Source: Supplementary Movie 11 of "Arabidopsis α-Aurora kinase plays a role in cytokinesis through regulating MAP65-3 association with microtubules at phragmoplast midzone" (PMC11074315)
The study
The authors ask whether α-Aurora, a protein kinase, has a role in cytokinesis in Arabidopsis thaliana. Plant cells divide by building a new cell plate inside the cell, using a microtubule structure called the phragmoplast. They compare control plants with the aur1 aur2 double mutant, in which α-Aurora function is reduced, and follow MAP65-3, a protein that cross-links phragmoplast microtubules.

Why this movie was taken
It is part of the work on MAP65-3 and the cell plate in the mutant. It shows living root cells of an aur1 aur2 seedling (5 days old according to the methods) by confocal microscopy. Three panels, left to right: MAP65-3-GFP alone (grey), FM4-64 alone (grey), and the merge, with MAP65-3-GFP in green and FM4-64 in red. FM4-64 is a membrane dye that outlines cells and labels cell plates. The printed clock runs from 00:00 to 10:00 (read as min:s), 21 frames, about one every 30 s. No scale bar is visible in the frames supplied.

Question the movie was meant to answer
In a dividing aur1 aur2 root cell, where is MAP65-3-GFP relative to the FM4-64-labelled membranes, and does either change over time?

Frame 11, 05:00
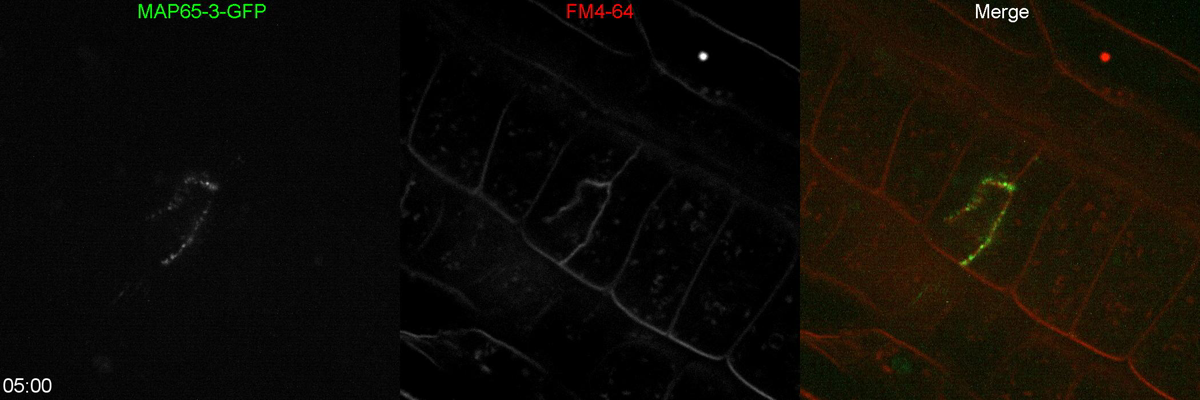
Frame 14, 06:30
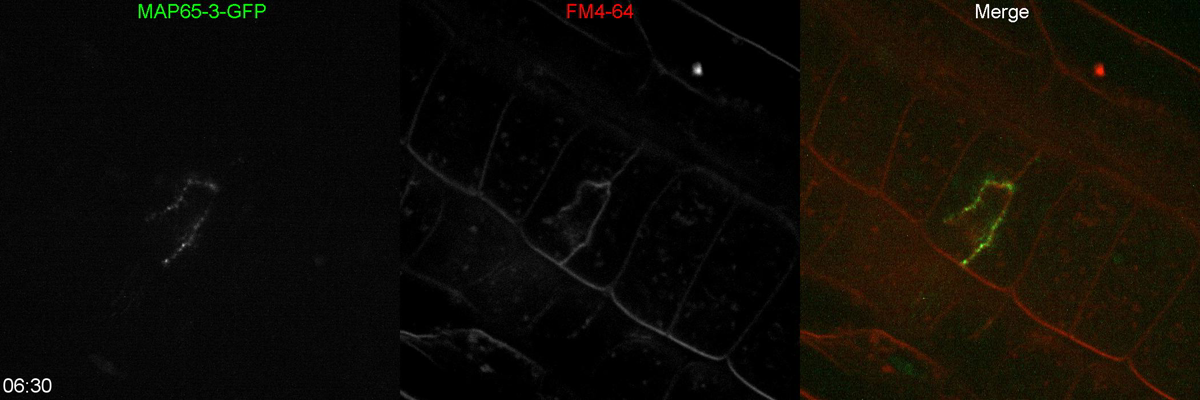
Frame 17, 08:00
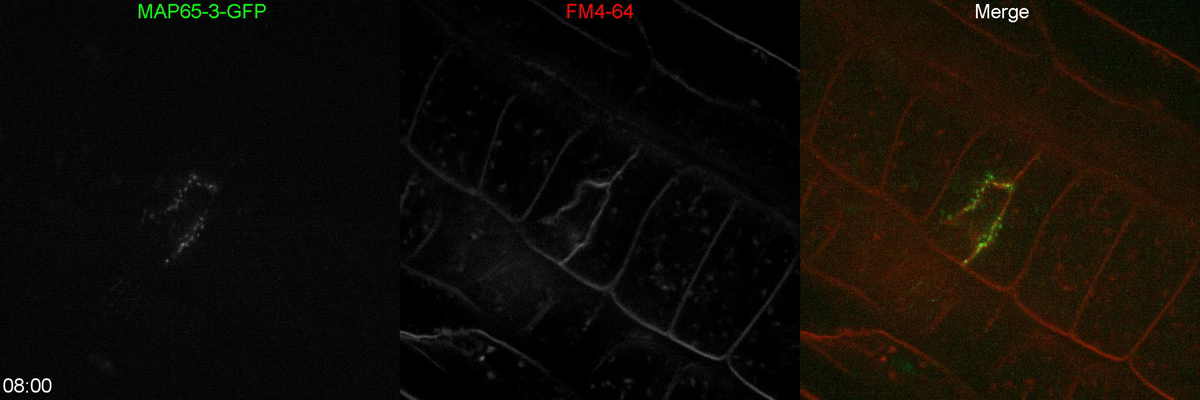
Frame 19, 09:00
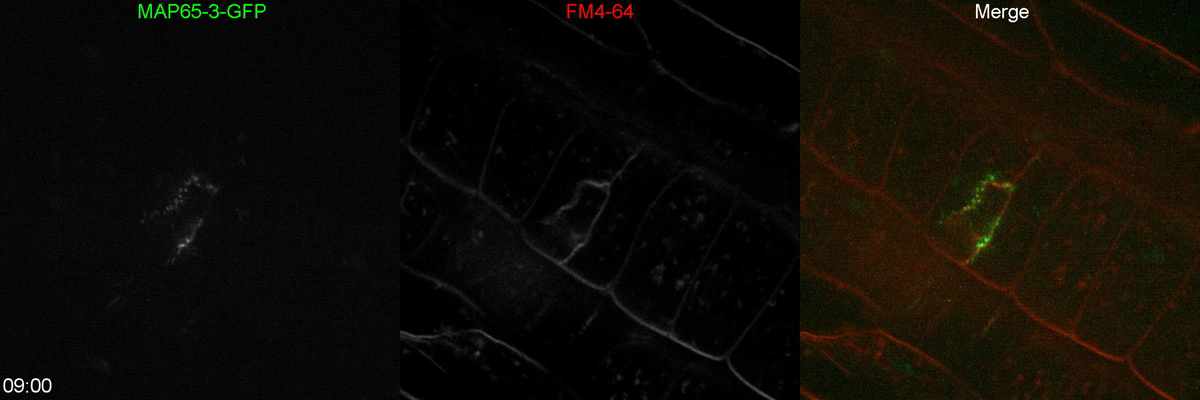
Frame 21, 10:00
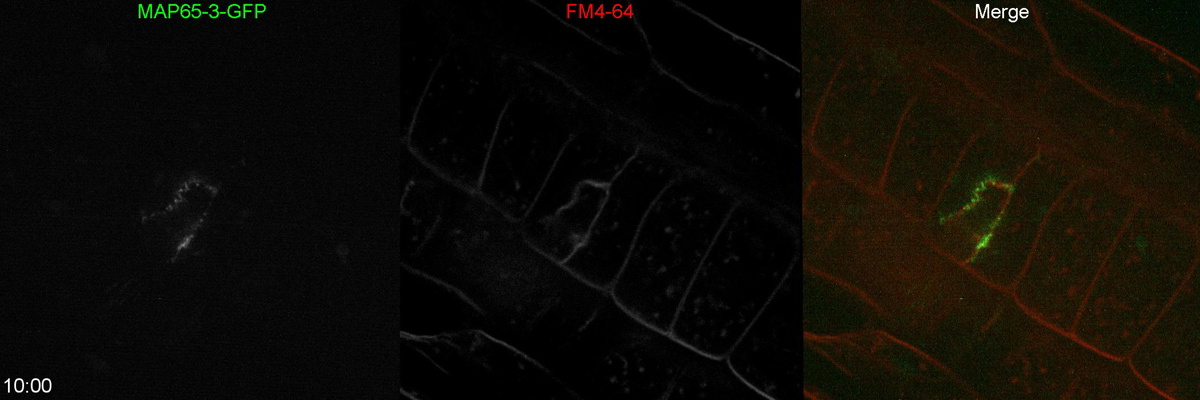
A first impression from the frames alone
MAP65-3 leaves the attached end of the plate but stays on the unattached branch and plate interior. Seen: MAP65-3-GFP at the side-wall contact falls progressively from about 05:00 to a weak trace, while the FM4-64 contact stays distinct. The segment from the fork to the opposite wall is nearly bare throughout. The branch, which never reaches a wall in this section, and the lower main plate keep or gain signal. Established: MAP65-3 normally shifts outward with the plate edge and disappears after attachment. Inference: this cell ends with signal in the interior rather than at the edge, the reverse of the usual outward pattern. One reading is that wall contact triggers a local removal step that still works, though perhaps late, with reduced α-Aurora, while removal away from walls is impaired. Slow depth drift through a tilted sheet could add to the decline.

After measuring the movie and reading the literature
MAP65-3 clears from the wall-attached plate end first
In the one branched root cell filmed with weakened α-Aurora kinase, the microtubule linker MAP65-3 fades where the new cell plate meets the side wall, and also at the plate's fork, while it stays or builds up on the dangling branch and a short way inside the plate; loss after attachment is already known.

A plant cell finishes dividing when its cell plate meets the side wall and the phragmoplast there is dismantled. MAP65-3, which cross-links phragmoplast microtubules, normally leaves the plate centre first and the edge last. Does this aur1 aur2 cell, with a forked plate, lose MAP65-3 at its attached end and keep it elsewhere?

The decisive tests cannot be run. The plate already touches the wall in frame 1, and there is no depth series or microtubule channel. Cause is therefore untested.

The loss itself is seen, in one cell. Between frames 10-13 and 18-21, MAP65-3-GFP in the 8 px beside the wall fell to 0.19 of its value while FM4-64 stayed at 0.80; the kink 24-40 px inside rose 1.6-1.7-fold and the mid-branch 1.4-1.7-fold. Bleaching cannot do that. But the fork and upper main plate also lost signal without a wall contact, the decline began before 05:00, and frames 8-9 show that a change of focus alone empties the contact window.

Of five other movies, one is a clear repeat. In S16 (MAP65-3AA in aur1 aur2) one edge touches the wall by about frame 5, and signal then halves in order from that wall inward, at frames 11, 20, 34 and on to 43, with a steady dye picture. Control S9 loses one end together with its microtubules, attachment unseen. S14 is ambiguous. S17 keeps both ends. S10, the only other movie of the same genotype and protein, goes against the reading: its left end brightens threefold while local microtubules fade, and the right end stays visible.

The best account is late but ordinary removal after attachment, combined with slow interior turnover (about 65%). Depth drift remains a serious rival (about 25%). The idea that removal away from walls fails outright is not supported, since the fork fades here and the attached half's interior clears in S16.

Fig. 5f shows this same cell; the dimming at the wall is visible there but undescribed, and the text stresses persistence at the branch. Figs. 4 and 6 and Supplementary Fig. S4 report interior retention and slow turnover. The nearest paper, on sac9-3, already reports late disappearance of MAP65-3 in wild type, persistence linked to branches, and loss upon attachment of a branch. What is left is a small lead from one plate: wall-side clearance can proceed with low α-Aurora and without the two mapped phosphorylation sites.

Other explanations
1. Depth drift through a tilted, folded sheet: about 25% as main cause in this cell, and likely a contributor. For: frames 8-9 empty the window by refocusing; slow correlation loss in frames 10-21; FM4-64 haze inside the fork suggests an obliquely cut sheet. Against: contact position stable; ordered clearing in S16 with stable dye.
2. Redistribution from contact to kink instead of separate loss and gain: about 10%. For: flat summed GFP and gain at 24-40 px. Against: the branch gains too; no puncta tracked. Not separable here.
3. Bleaching: excluded as the cause, because nearby regions rise in the same frames.
4. Removal away from walls fails altogether: not supported. Fork and upper plate fade here, and the attached half's interior clears in S16. Delayed interior removal is the authors' own claim.

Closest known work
Nearest: PMC10355833 (opened), Arabidopsis root, wild type and sac9-3. Same: in wild type the MAP65-3 domain shrinks late and disappears; in sac9-3 persistent MAP65-3 goes with a branch from its inner domain, and on the branch MAP65-3 disappears upon attachment; attached and unattached parts of one plate differ. Differs: a phosphoinositide phosphatase mutant; there the near-wall domain persists, here the wall end empties. Left as new: the same kind of loss seen in one aur1 aur2 cell, and an inward order of clearing in one MAP65-3AA aur1 aur2 plate.
PMC11074315 (source, opened): same cells; persistence reported, wall-side loss not described.
PMC7866812 (opened): katanin mutant, persistent phragmoplast microtubules, unevenly matured plates; the passages read do not follow MAP65-3.
PMC11234383 (opened): cites delayed phragmoplast disassembly in tan1; follows TAN1.
PMC9643714, PMC6747500, PMC12012799 and PMC13323771: seen in search lists only, not opened.

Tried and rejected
First kymograph used a path offset by the 20 px label strip; redone. Mean distance of signal from the contact moved only from about 36-38 to 40 px, so a bulk inward shift is weak. S10 automatic extents included background on the right, so right-end numbers were dropped and that end was judged by eye; S9 extents fail after frame 121 and were not used. My first draft called S14 a plain negative; measuring it made it ambiguous. It also said the whole left half of S16 keeps rising; only the outer left does, while the part nearer the centre peaks at frames 33-38 and falls. Its S10 numbers paired different frames and are corrected here.

